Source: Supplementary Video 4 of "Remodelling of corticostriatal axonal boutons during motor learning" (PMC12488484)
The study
The authors train head-fixed, awake wild-type mice (C57BL/6J) on a cued lever-pushing task over about two weeks. Through a chronic window they use two-photon imaging to follow axons from primary motor cortex, and the boutons (swellings) on them, in the dorsolateral striatum.

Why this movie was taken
To follow the same boutons on one axon across training. Left: early stage, day 2. Right: late stage, day 14. Axons sparsely express the calcium sensor GCaMP6s (brighter when calcium rises). Top: averaged still image, boutons numbered 1-6, scale bar 5 µm. Middle: raw calcium imaging movie of the same field. Bottom: z-scored calcium traces of boutons 1-6, drawn as time advances; vertical bar 5 SD, time axis in seconds, just over 100 s. Imaging was at about 15 frames per second. Red vertical lines: onset of rewarded lever movements. Blue vertical lines: unrewarded lever movements. Open and filled circles above the traces mark events picked out by the authors.

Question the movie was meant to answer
How does calcium activity compare between boutons on the same axon, around lever movements, at the two training stages?

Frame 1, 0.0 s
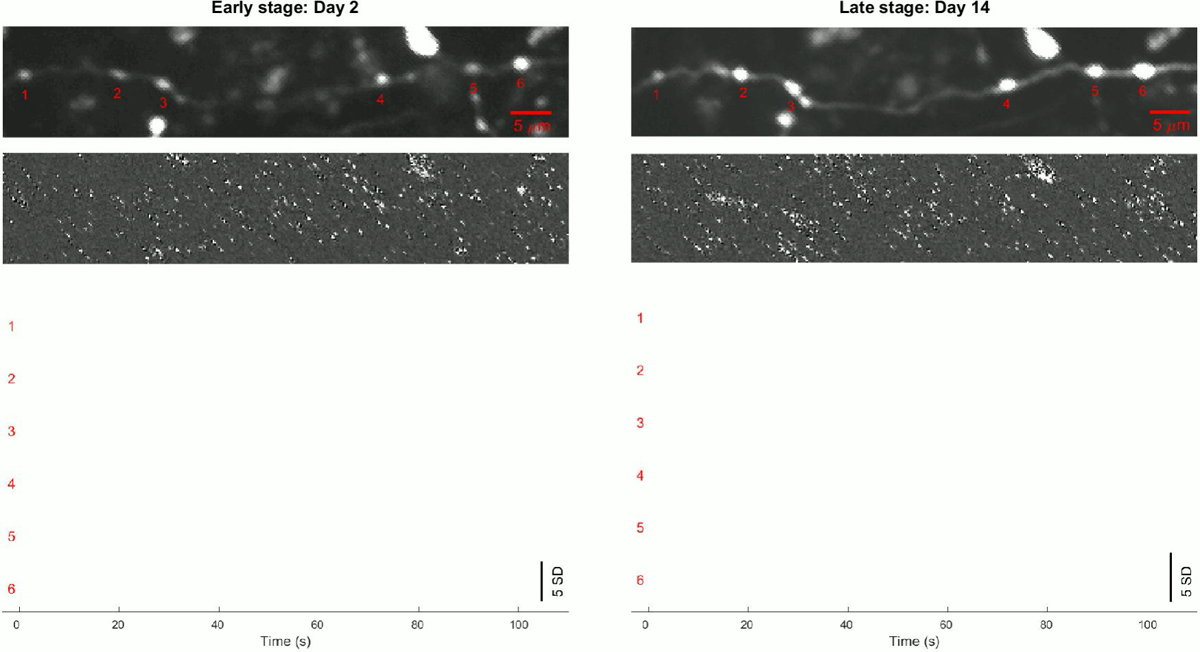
A single corticostriatal axon from primary motor cortex crosses the dorsolateral striatum, a region needed for well-practised actions, with boutons strung along its shaft. Boutons of this type generally release glutamate onto striatal neurons. A spike travelling down the axon opens voltage-gated calcium channels at each bouton, and the calcium entry triggers vesicle release. GCaMP6s reports that calcium but rises and decays slowly, so it blurs closely spaced spikes together. Because one axon carries the same spike train, its boutons might be expected to signal together; local differences in channels, calcium buffering, presynaptic modulation or spike conduction could make them diverge. The experiment tests how far they do so around rewarded and unrewarded pushes, early and late in learning.

The averaged images show the same six boutons along a similar path on both days, so the axon has kept these sites through training. Several, notably 2, 5 and 6, look brighter on day 14, which could mean more calcium activity, a larger bouton, more sensor or better focus. The raw frames are mostly sparse, noisy signal, with small clusters near bouton 6 on day 2 and boutons 2 and 3 on day 14. No traces or movements are drawn yet, so one frame cannot establish that any bouton is firing.

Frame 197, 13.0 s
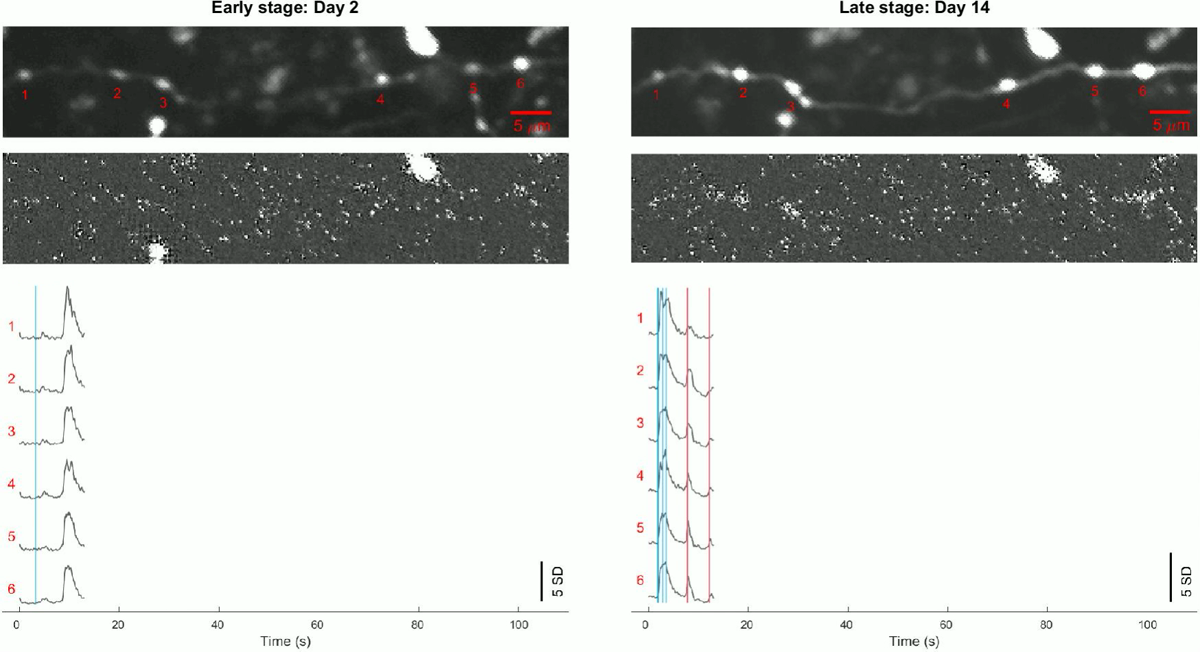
All six boutons rise and fall together on both days, as expected if spikes travelling down the axon reach every bouton. On day 2 the unrewarded push at about 3 s is followed by only a slight rise; the large shared transient near 9-10 s, when the axon lights up along its length, has no marked push beside it. This motor cortex axon can therefore fire strongly without a marked push, perhaps with other movements. On day 14 a burst of unrewarded pushes at about 2-4 s coincides with a large transient in every bouton, probably a spike burst whose calcium signal summates and then decays over several seconds. The rewarded push near 8 s brings a smaller transient, relatively weak in bouton 1, so sharing spikes does not guarantee equal responses. The next rewarded push, near 12 s, is too recent to judge.

On day 2, neighbouring bright structures light up while this axon is quiet or decaying, which argues against a field-wide artefact. Two short stretches cannot establish a learning effect.

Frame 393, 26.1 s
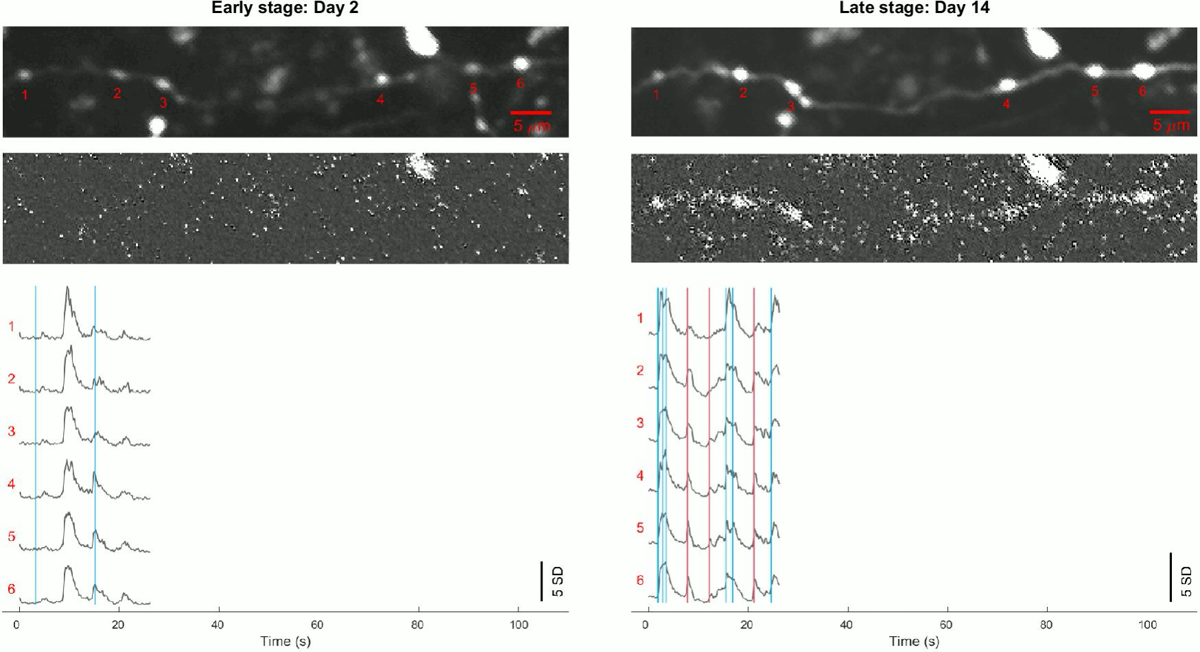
On day 14, the boutons keep firing together around pushes but weigh the events differently. The rewarded push near 12 s is followed by a modest, uneven climb, steeper in bouton 2 than in bouton 1. Two unrewarded pushes near 16-17 s then accompany a large shared transient, with a tall peak in bouton 1. At the rewarded push near 21 s, boutons 2-6 jump while bouton 1 rises weakly and more slowly; after the unrewarded push near 25 s it rises strongly again as the axon lights up. Bouton 1 may therefore favour unrewarded pushes, perhaps because neuromodulators or local inhibition tune its calcium entry, or because it responds only to stronger spike bursts. Few events and noise leave this open.

On day 2, calcium starts rising about 0.4 s before the unrewarded push near 15 s, so the spikes probably belong to preparing or starting the movement. The transient is modest and about 1.7 times larger, relative to each bouton's own maximum, in boutons 4-6 than in 1-3, so unequal responses are not exclusive to late training. A small shared rise near 21 s has no marked push.

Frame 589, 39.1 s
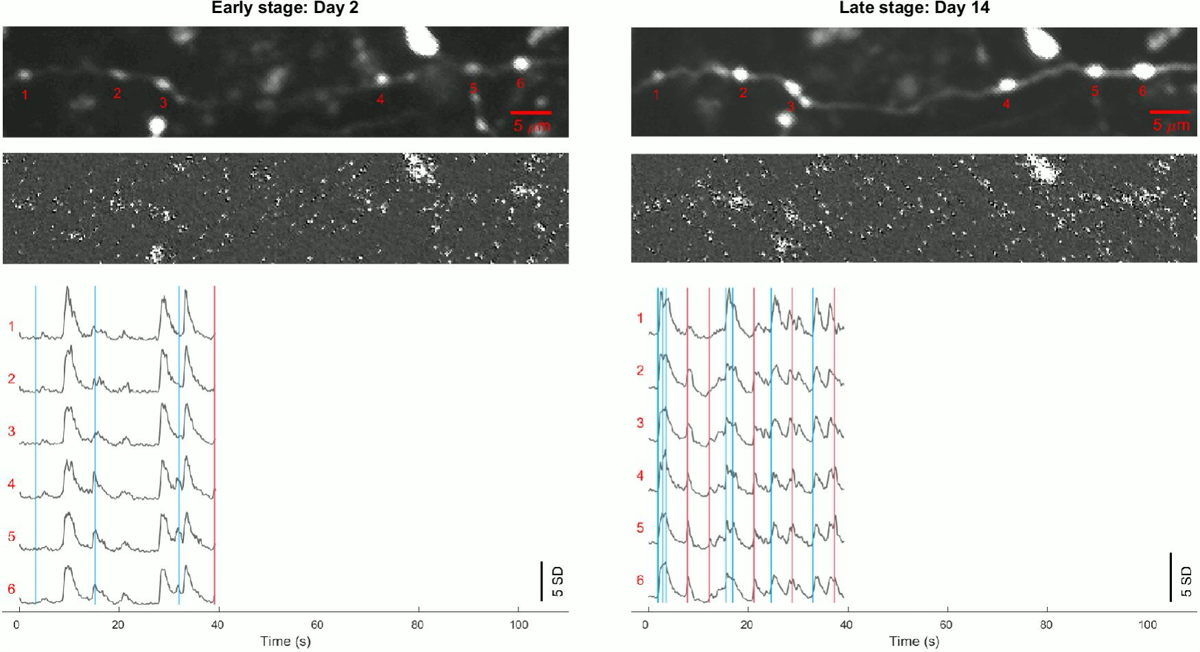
On day 14, bouton 1 again parts from the others at rewarded pushes. After the unrewarded push near 33 s all six boutons rise, bouton 1 most steeply. Near 28 and 36 s the axon instead starts firing about a second before a rewarded push. At the push itself boutons 4 and 5 gain a further sharp peak, clearest in bouton 5 near 37 s, while bouton 1 is already falling. Bouton 1 therefore receives these spikes but seems to miss the component tied to rewarded pushes. The tissue shifts by roughly 0.7-0.8 µm for an instant at the 37 s push, so that extra peak could be partly movement. Because bouton 1 also rises strongly before these pushes, a simple preference for unrewarded pushes looks less likely.

On day 2, a large shared transient near 29 s has no marked push. Boutons 4-6 then show a small peak that 1-3 largely lack, beginning just before the unrewarded push near 32 s; about a second after the push all six surge together. This repeats the pattern at 15 s and suggests local control of that axon stretch; here the tissue shows no matching sideways jump. The rewarded push near 39 s is too recent to judge.

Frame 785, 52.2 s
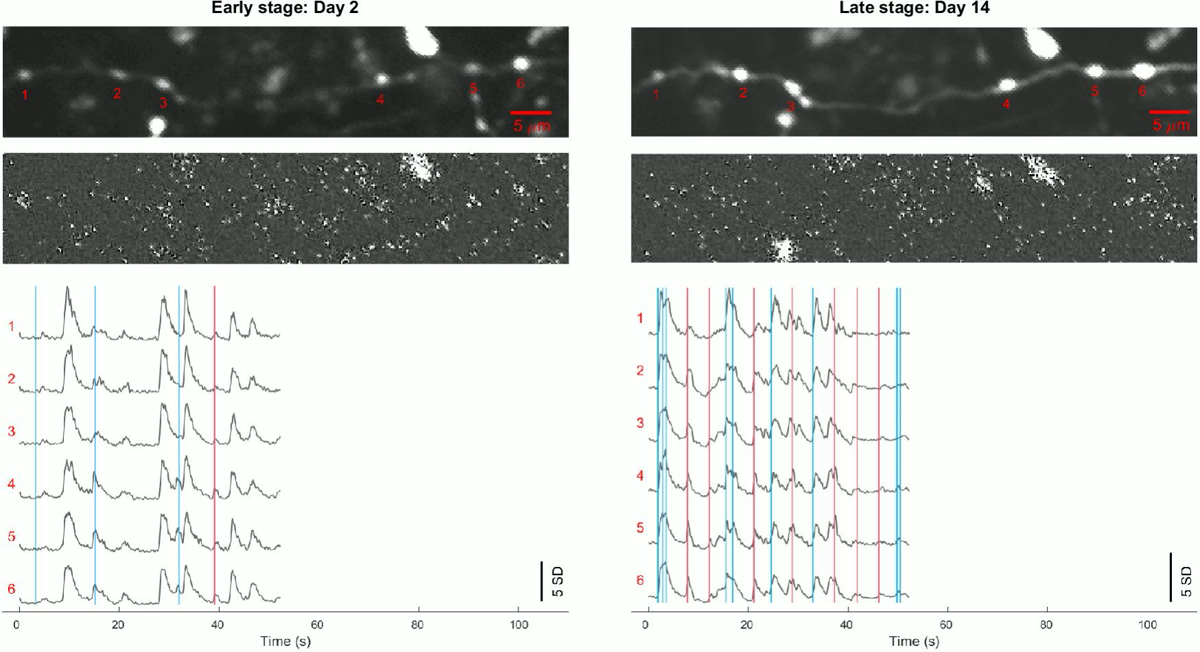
On day 14, the axon falls nearly silent while the mouse keeps pushing, so its firing is not required for each push. After about 40 s all six boutons settle near baseline. Rewarded pushes near 42 and 46 s and unrewarded pushes near 50-51 s bring at most small bumps, slightly clearer in boutons 2-4 than in bouton 1 after 46 s. Because every bouton quiets together, the parent motor cortex neuron has probably stopped sending spike bursts, rather than each bouton being silenced locally. The movements may differ, or other neurons may be driving them. Neighbouring structures brighten near 52 s, which argues against simple loss of focus. Pushes without sharp peaks also make tissue movement a weaker explanation for the earlier ones.

On day 2, the rewarded push near 39 s brings only a slight rise. The axon then fires near 43 s and, more weakly, near 47 s in all boutons with no marked push, again showing loose coupling to pushing.

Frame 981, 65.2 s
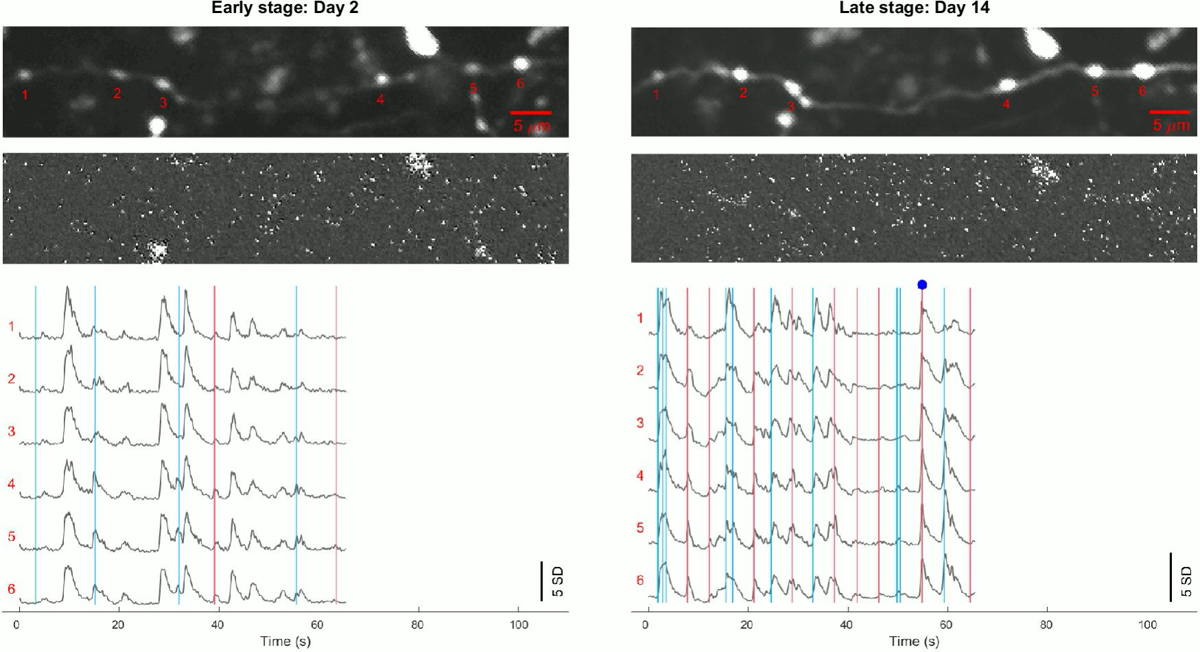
On day 14 the axon resumes strong firing, and its boutons share one event but split on the next. After the quiet spell, all six boutons rise steeply about 0.4 s before the rewarded push near 55 s, peak around the push, and decay over about 4 s. Because the spikes lead the push, they probably help prepare or start it rather than report its reward. The authors mark this event with a filled circle, probably as an example of shared activity. Calcium rises just as early before the unrewarded push near 59 s, but its size is graded along the axon: boutons 4-6 reach about 4.5 SD, 2 and 3 about 3 SD, and bouton 1 less than 1 SD. Bouton 1 climbs modestly near 61 s, so spikes do reach it. A brief tissue shift follows only after this split has begun, so it cannot have created it.

Bouton 1 has now responded strongly to a rewarded push and weakly to an unrewarded one, so my earlier suggestion that it favours unrewarded pushes, or misses a reward-linked component, looks wrong. Its calcium entry may instead vary from event to event, perhaps through local modulation or incomplete spike conduction.

On day 2, the unrewarded push near 56 s brings only small bumps, slightly clearer in boutons 4-6. Neither day's rewarded push near 64-65 s can be judged yet.

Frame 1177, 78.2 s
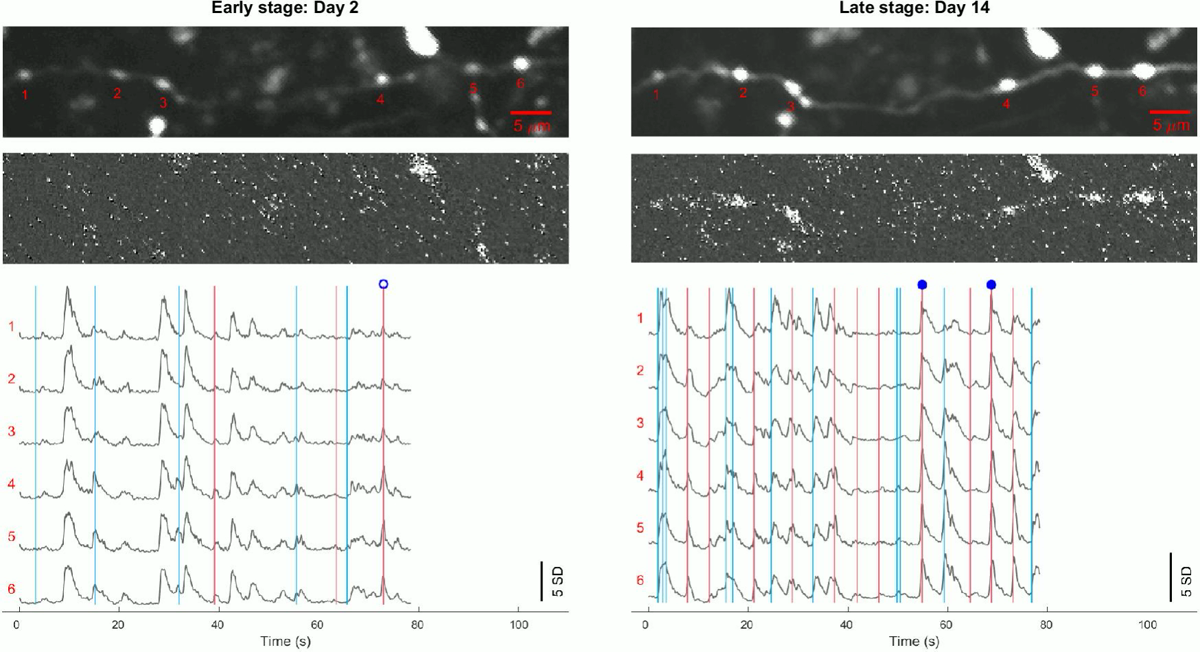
On day 14, the whole axon again fires around a rewarded push, whereas on day 2 a rewarded push goes with one stretch more than another. The day 14 push near 64-65 s brings no clear transient, but all six boutons rise steeply from about 0.4 s before the one near 69 s. Its filled circle strengthens the reading that this symbol marks shared responses. The rewarded push near 73 s is less even: boutons 4-6 peak as high as they did at 69 s (about 4-4.7 SD), 2 and 3 somewhat lower, and bouton 1 falls to less than half its previous peak. Around the unrewarded push near 77 s, boutons 2-6 light up while bouton 1 lags, much as near 60 s, though this event is unfinished.

On day 2, the rewarded push near 64 s evokes almost nothing. After unrewarded pushing near 66 s, low, irregular activity persists for several seconds. Around the rewarded push near 73 s, boutons 4-6 peak sharply but 1-3 rise about half as much; the open circle probably marks this unequal response. It repeats the split at 15 and 32 s, favouring local control of calcium entry or spike conduction. The rise again begins about 0.4 s before the push, the tissue does not shift sideways, and neighbouring structures do not brighten, so tissue movement is a weak explanation, though a small change in depth is not excluded.

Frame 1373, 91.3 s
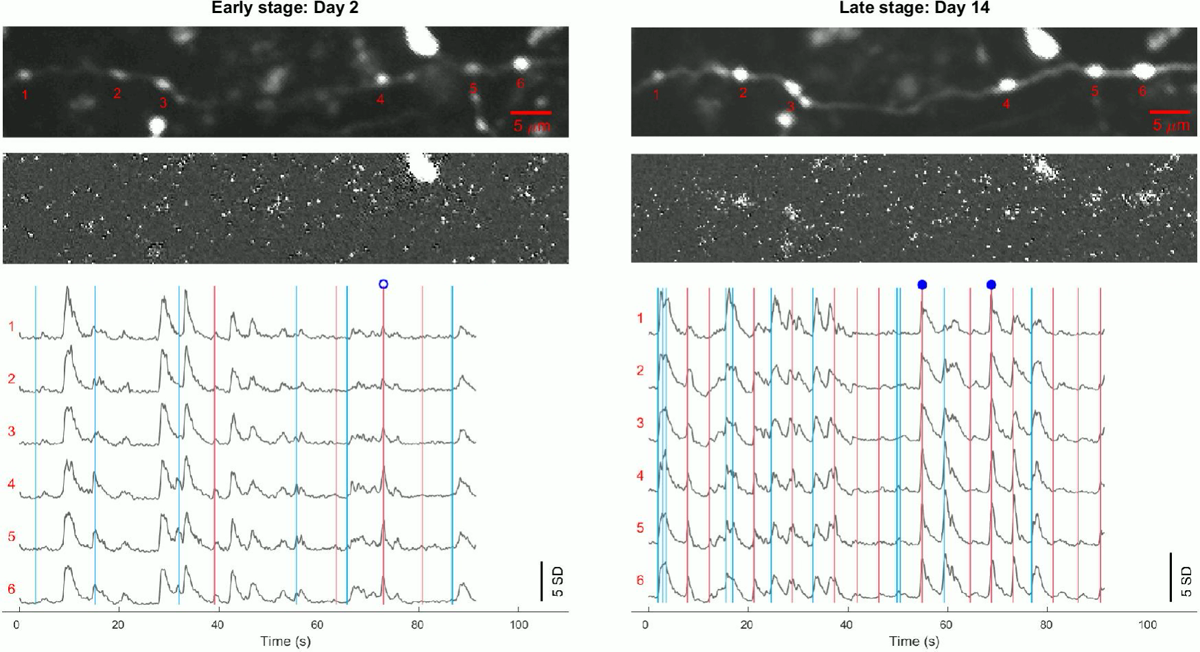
The axon falls quiet on both days, and rewarded pushes fail to recruit it even late in training. On day 14, the event near 77 s finishes as a transient in all six boutons, but an unequal one: bouton 1 stays near 1.4 SD while boutons 2-6 reach about 3 SD. This is a further event, after those near 59 and 73 s, in which bouton 1 takes up less calcium than its neighbours, so weak coupling there is recurrent rather than a single lapse. Calcium then decays to near baseline, and rewarded pushes near 81 and 86 s bring no clear transient. This second shared silence again points to the parent neuron pausing its spike bursts. The push near 91 s is too recent to judge.

On day 2, the rewarded push near 81 s also leaves every bouton flat. After unrewarded pushing near 87 s, all six rise together about a second later and peak near 88-89 s, with boutons 4-6 only about 1.4 times as strong as 1-3. The larger split is therefore not fixed, and the small overall size of an event does not by itself produce it. The delay suggests activity related to what follows the push rather than its onset. A large neighbouring structure brightens before this transient and stays bright as the axon decays, so it is probably driven independently.

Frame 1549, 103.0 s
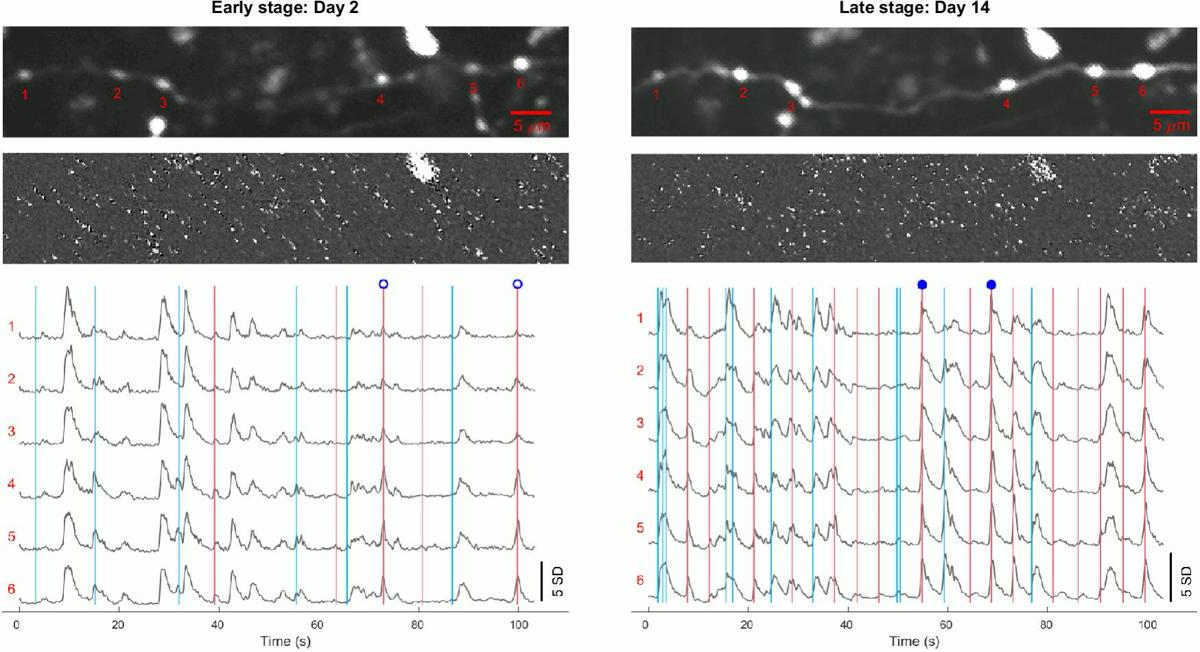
On day 14 the axon ends its silence with strong firing in all its boutons around rewarded pushes, while on day 2 a rewarded push again goes with one stretch more. The day 14 push near 91 s is followed by a broad transient in all six boutons, peaking 1-2 s later as much of the axon lights up. The push near 95 s adds no clear response. Near 99 s all six start rising about 0.5 s before the next push, so this firing may relate to preparing or starting the movement rather than to reward; bouton 1 peaks lowest and boutons 4-6 highest.

On day 2, boutons 4-6 peak sharply near 100 s at about 2.7 times the relative size of 1-3, also starting some 0.4 s before the push, so this lead is not a product of training. The second open circle supports its reading as unequal activity. The tissue does not shift sideways and no measured neighbour brightens with the axon, so local control of calcium entry or spike conduction is a better explanation than tissue movement, although a small depth change remains possible.

Overall, this axon's firing around rewarded pushes looks more uniform late in training, though bouton 1 still lags in some events and silences persist. Over the whole recording, the boutons match each other about equally well on both days, so the change is confined to movement periods. One axon and two sessions cannot show that learning caused this.

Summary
A primary motor cortex axon carries spikes to a string of boutons in the dorsolateral striatum, where calcium entry triggers transmitter release. GCaMP6s reports that calcium slowly, so its transients probably reflect merged spike bursts. The same six boutons appear on days 2 and 14.

On day 2, the largest shared transients near 9-10 and 29 s have no marked push, while another follows an unrewarded push near 32 s. Rewarded pushes near 39, 64 and 81 s evoke little. Around those near 73 and 100 s calcium rises sharply in boutons 4-6 but less in 1-3.

On day 14, the mouse makes more rewarded pushes (16 against 5) and the axon fires around many of them, with shared transients near 55, 69, 91 and 99 s. Bouton 1 still responds weakly near 21, 59, 73 and 77 s. All boutons quiet together near 40-54 and 80-90 s despite continued pushing, probably because the parent neuron stops bursting. At several pushes on both days calcium rises about 0.4 s before the push, so this firing probably relates to preparing or starting movement rather than to reward.

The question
Boutons on this axon usually share calcium events at both stages, but their responses around rewarded pushes are more uniform on day 14. On day 2, boutons 4-6 respond two to three times as much as 1-3 near 73 and 100 s, the events with open circles (78.2 and 103.0 s frames). On day 14, the two stretches match near 55 and 69 s, marked by filled circles (78.2 s frame). Measured on the raw movie, the mean correlation between boutons is about 0.89 over each whole recording; around rewarded pushes it is 0.77 on day 2 and 0.90 on day 14. Uniformity is incomplete: near 59 s, an unrewarded push, boutons 4-6 again exceed 1-3 about 1.8-fold.

The movie answers partly: it illustrates the contrast in one axon, but day 2 has only five rewarded pushes, three of them with little signal to correlate, and the circled events were selected.

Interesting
1. On day 2, boutons match within about 1.4-fold when the axon fires without a marked push or well after one, yet split two- to threefold at the two circled pushes. Similar-sized transients near 47 and 88 s split much less, so event size alone does not explain it, and no sideways tissue shift or neighbour brightening accompanies it. Movement may bring local modulation, perhaps by dopamine or acetylcholine, or some bursts may conduct unevenly. In other work, single-spike calcium varied more than tenfold between boutons of one neuron, and dopamine altered presynaptic calcium (review, PMC6664352). Fairly sure of the pattern, unsure of the cause, since depth changes could contribute. Test: image a calcium-insensitive second fluorophore and block presynaptic receptors locally.

2. On day 14, the whole axon falls silent through runs of pushes, including rewarded ones. Different cortical neurons may drive different pushes, or the movements may vary. In rats, silencing striatum-projecting motor cortex neurons after learning left a skill intact (PMC8880788), so pushes without this input are plausible. Fairly sure of the silence. Test: record the parent cell body and many axons with detailed movement tracking.

3. Boutons 2, 5 and 6 look brighter in the day 14 average, perhaps because of growth, higher activity or more sensor. Low confidence, as focus and display scaling could explain it, and several boutons are saturated in the images. Test: measure volume with a structural fluorophore, then examine active zones by electron microscopy.

